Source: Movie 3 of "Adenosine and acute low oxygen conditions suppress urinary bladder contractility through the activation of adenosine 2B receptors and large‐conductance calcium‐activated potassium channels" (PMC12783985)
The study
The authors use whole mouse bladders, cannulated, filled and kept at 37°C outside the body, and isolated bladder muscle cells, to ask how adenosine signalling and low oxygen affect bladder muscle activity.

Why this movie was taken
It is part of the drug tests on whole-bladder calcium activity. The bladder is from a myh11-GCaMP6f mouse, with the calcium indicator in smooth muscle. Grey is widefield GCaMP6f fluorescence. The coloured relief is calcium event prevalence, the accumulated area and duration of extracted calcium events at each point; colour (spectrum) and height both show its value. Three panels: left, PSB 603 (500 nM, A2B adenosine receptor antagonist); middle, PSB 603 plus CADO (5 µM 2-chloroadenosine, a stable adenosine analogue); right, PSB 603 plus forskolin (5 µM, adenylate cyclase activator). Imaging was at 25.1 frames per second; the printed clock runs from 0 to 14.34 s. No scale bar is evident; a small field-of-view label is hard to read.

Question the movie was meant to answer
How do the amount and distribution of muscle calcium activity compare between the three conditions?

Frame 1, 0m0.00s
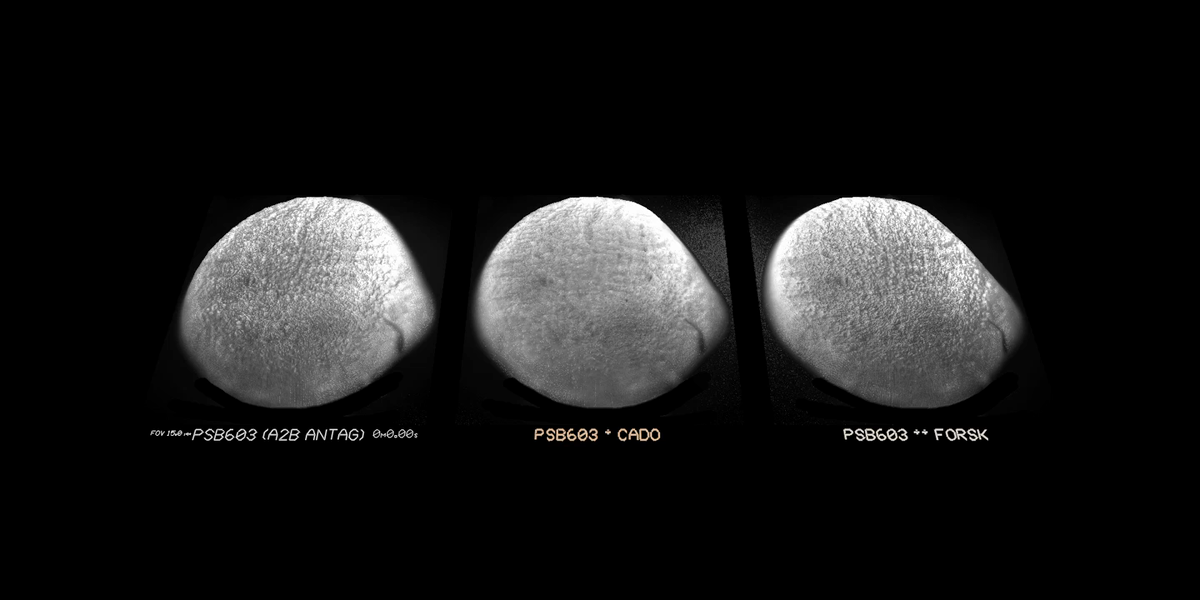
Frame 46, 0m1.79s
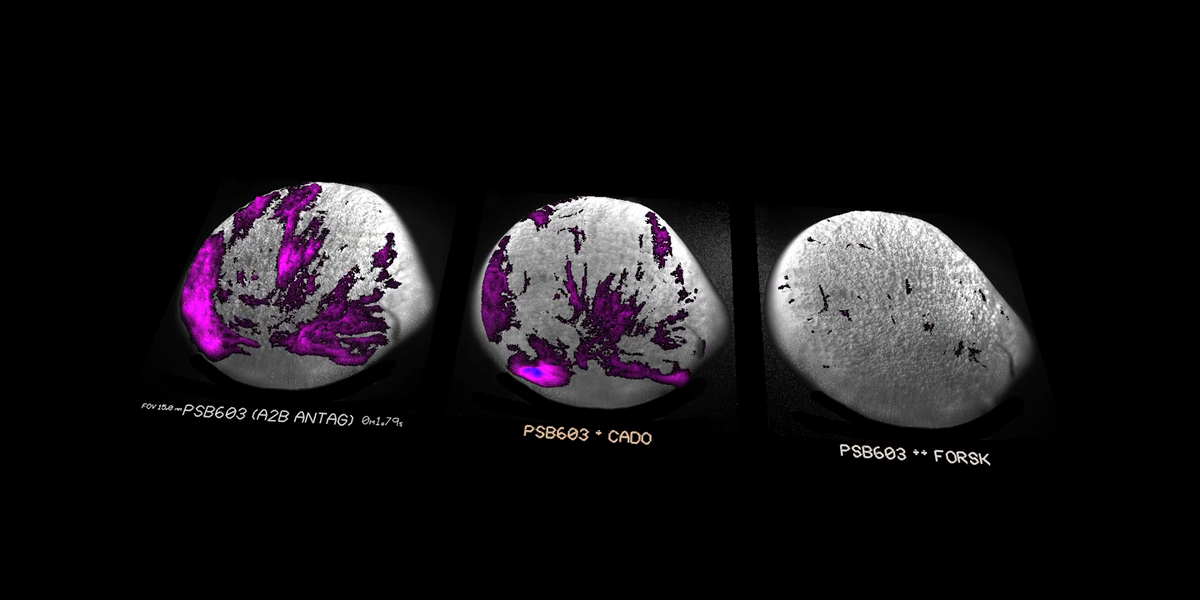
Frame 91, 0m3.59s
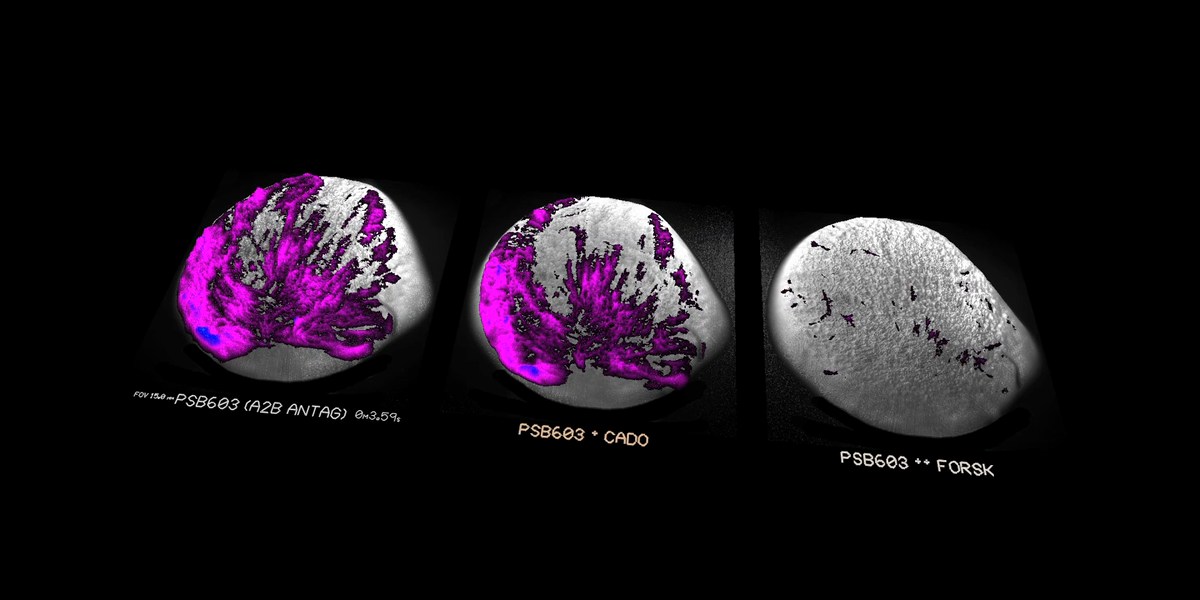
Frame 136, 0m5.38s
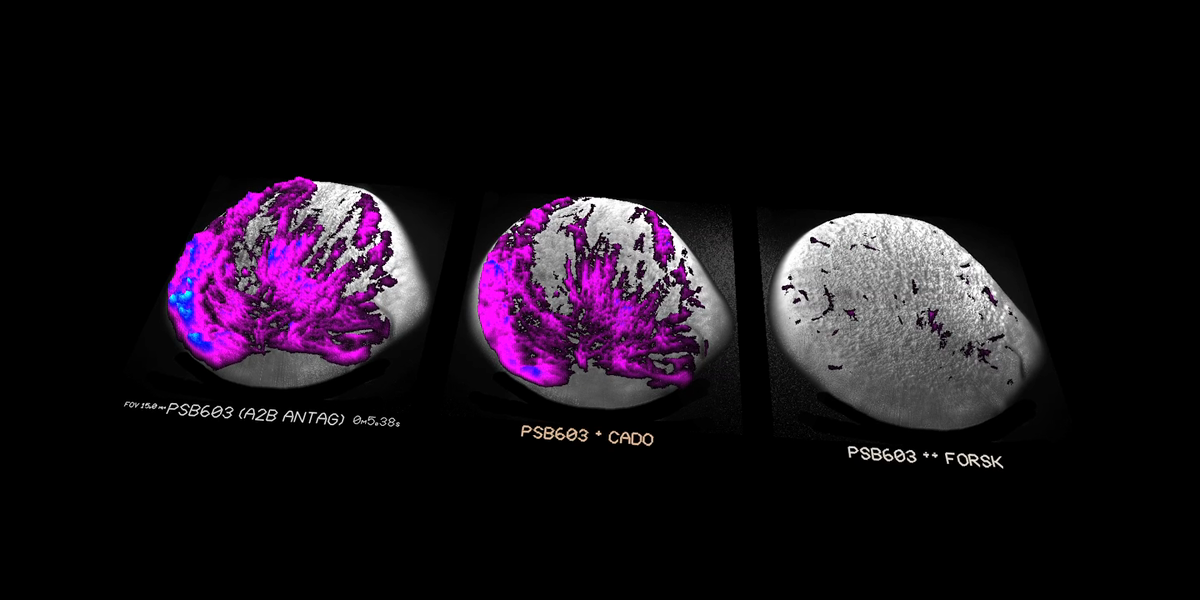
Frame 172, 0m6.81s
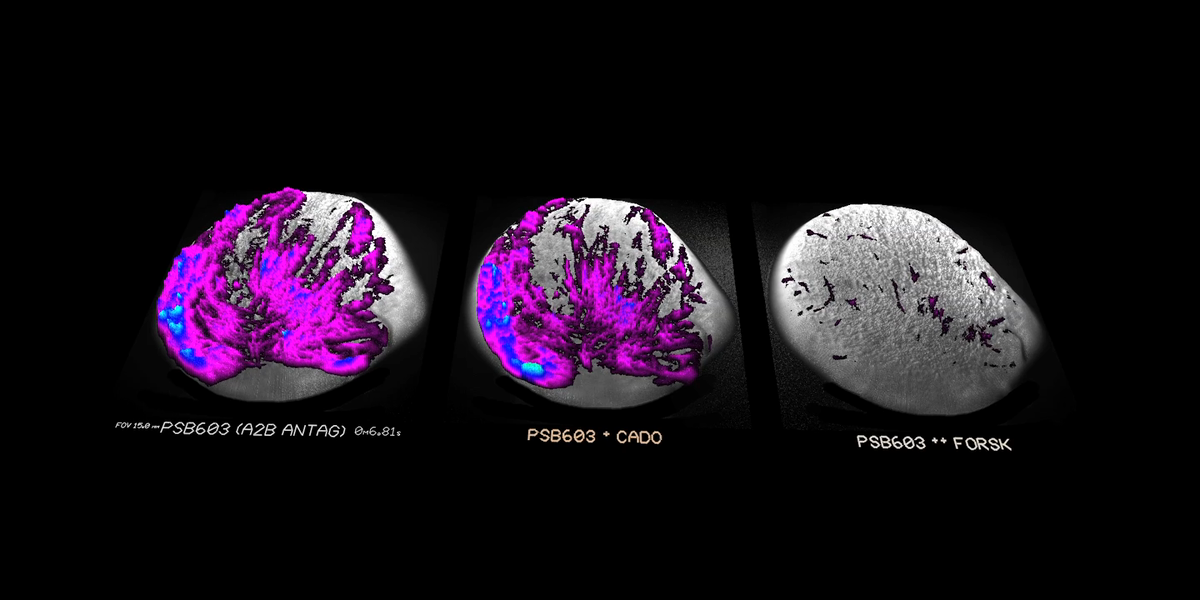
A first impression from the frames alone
Possible every-other-burst (2:1) firing of the lower margin under PSB 603 plus CADO. The CADO mid-margin gained fastest at about 0.2, 2.8, 6.2, 8.7, 11.6 and 13.9 s. The lower end seems to add strongly in only every second burst. It jumps by 0.8-1.2 s, changes little between 2.4 and 3.3 s, jumps again at 6.5-6.8 s, adds little at 8.6-9.0 s, jumps a third time at 11.5-12.3 s, and changes little after 13.5 s. The mid-margin intervals also run short-long-short-long-short (about 2.6, 3.4, 2.5, 2.9, 2.3 s), with the longer intervals before the strong bursts. The notes say only that different bundles gain each time; an ordered alternation would be a stronger claim. By inference, this could be 2:1 conduction block into slowly recovering muscle, or alternation in store calcium or refractoriness as described in other excitable tissues. PSB 603 alone does not alternate as cleanly: its lower end gains strongly in the 7.9 s burst and again in the 10.8-11.9 s burst. Only six bursts are available, so chance is a serious alternative.

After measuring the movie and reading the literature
Bladder edge patch skips some calcium bursts
In one mouse bladder under two drug conditions, a patch of muscle at the lower edge fired only about every 4 to 6 seconds while the muscle beside it fired about every 2 to 3.5 seconds, so under one drug pair the patch joined three of five bursts in strict alternation, but this is too few bursts to show that it is a rule.

Claim tested: with A2B receptors blocked and CADO present, the lower edge of the bladder joins every second calcium burst. The decisive tests (raw traces over minutes, several bladders, pacing) cannot be run on one 14-s prevalence movie.

What is seen. In this one bladder under CADO, the lower-end core fired strongly in 3 of 5 scorable bursts, missing the second and fourth: gains 1.05, 0.06, 1.24, 0.21, 1.72. Peak height gives the same order with or without correction for the relief. The adjoining margin fired every 2.5-3.0 s from 3.2 s. Two parts of the claim fail. Burst 6 is cut off by the end of the movie, and the short-long interval pattern depends on where one looks. The burst-4 miss is partial at the core's upper edge.

A check made on review changed my reading. I had argued that under PSB 603 alone the same region repeats after 1.3 s, but those points were not the same patch. After aligning the two panels, the matched core fires mainly at about 2.0, 7.8 and 11.9 s, while its neighbour fires at 1.3, 4.7, 8.2 and 10.4 s. So slow repetition is present in 2 of 2 active panels, and is not peculiar to CADO. Against this, unmatched small windows over the PSB lower end show gaps under 2.5 s at 26 of 30 points, and that panel is noisier.

What it means is untested. Slow recovery that admits every second burst fits the two failures at one border. But the patch fired without its neighbour in CADO burst 1 and before it at 7.7-7.85 s under PSB 603, which suggests timing of its own. With two weak bursts of five the alternating order is 1 in 10 by chance, at a site chosen after looking; 7 of 140 tiles share it. Movie 1 regions skip without order; Movies 2 and 4 cannot test it.

The paper's text and Figs 2 and 6 pool the whole surface. In the peer review file the authors show six successive waves, no two alike, and name refractoriness among the causes; page 18's map pools all angles. What is left as new is one slow patch with a brief 1-in-2 order.

Weights: own slow timing 40%, ordinary variability 30%, 2:1 entry block 20-22%, the rest artefact or calcium alternans. The authors' full 80-s recording would decide.

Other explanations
Recovery-limited 2:1 entry block (about 22%). FOR: in CADO, bursts 2 and 4 ran down the margin and died at the same border 2.5-2.8 s after the last core discharge, and bursts 3 and 5 entered after 5-6 s; the matched PSB core responds weakly or not at all at 4.5 s, about 2.5 s after its own discharge. AGAINST: the patch fires without or before its neighbour; only two failures in CADO; PSB windows that do show short gaps. My first version took a check's short gaps as strong evidence against block; those points were not matched to the CADO core, so I withdraw that weight.

Store-calcium or burst-size alternans (about 3%). Prevalence is built from thresholded events and is not amplitude (Methods); untestable here.

Artefact of display or event extraction (about 5%). AGAINST: CADO order survives all corrections, grey layer static. REMAINING: a skip may be a discharge below the 2.1 SD threshold, and the authors warn of edge bloom and wall motion at the perimeter.

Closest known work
Nearest, opened: PMC12783985 (source, with peer review file). SAME: same method, similar or same bladder, waves that differ each time, refractoriness named. DIFFERS: timing called haphazard, no regional interval or alternation analysis. LEFT AS NEW: one patch with longer gaps than its neighbour, in strict 1-in-2 order for five bursts under CADO, one bladder.

PMC6335571 (opened, passages): isolated rat bladder micromotions vary in initiation and distance travelled, and gap-junction blockers and isoprenaline were tested. DIFFERS: wall movement, no 2:1 pattern in the passages read.

PMC13134435 (opened, passages, mainly urethral sections): review stating that neither bladder nor urethra shows coordinated regular contractions, with rhythmicity at cell and tissue level. DIFFERS: no burst alternation in the passages read.

Not opened, abstracts only: PMC6158746, PMC6061979 (detrusor syncytium and action potential models); PMC4935945 (alternans and Wenckebach block in heart-type models).

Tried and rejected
Fixed ROI without displacement correction: false fall after 12.5 s as the peak left the box. Displacement constants 0-0.45: same order in the core, not in the outer lip. Duplicate frames: none exact; compression steps about every 24 frames are far from the 5-6 s spacing. Grey layer as raw calcium: static, unusable. General alternation: no, 7 of 140 tiles. Unmatched PSB lower-end points showing 1.3 s gaps: withdrawn as a test of the same patch after matching. Matching by bounding box: gave a different spot (225,142) with weaker steps, and the box caught extra material on the left panel, so the affine match was used. Left-panel registrations that failed were replaced by a check. Forskolin panel: too sparse.

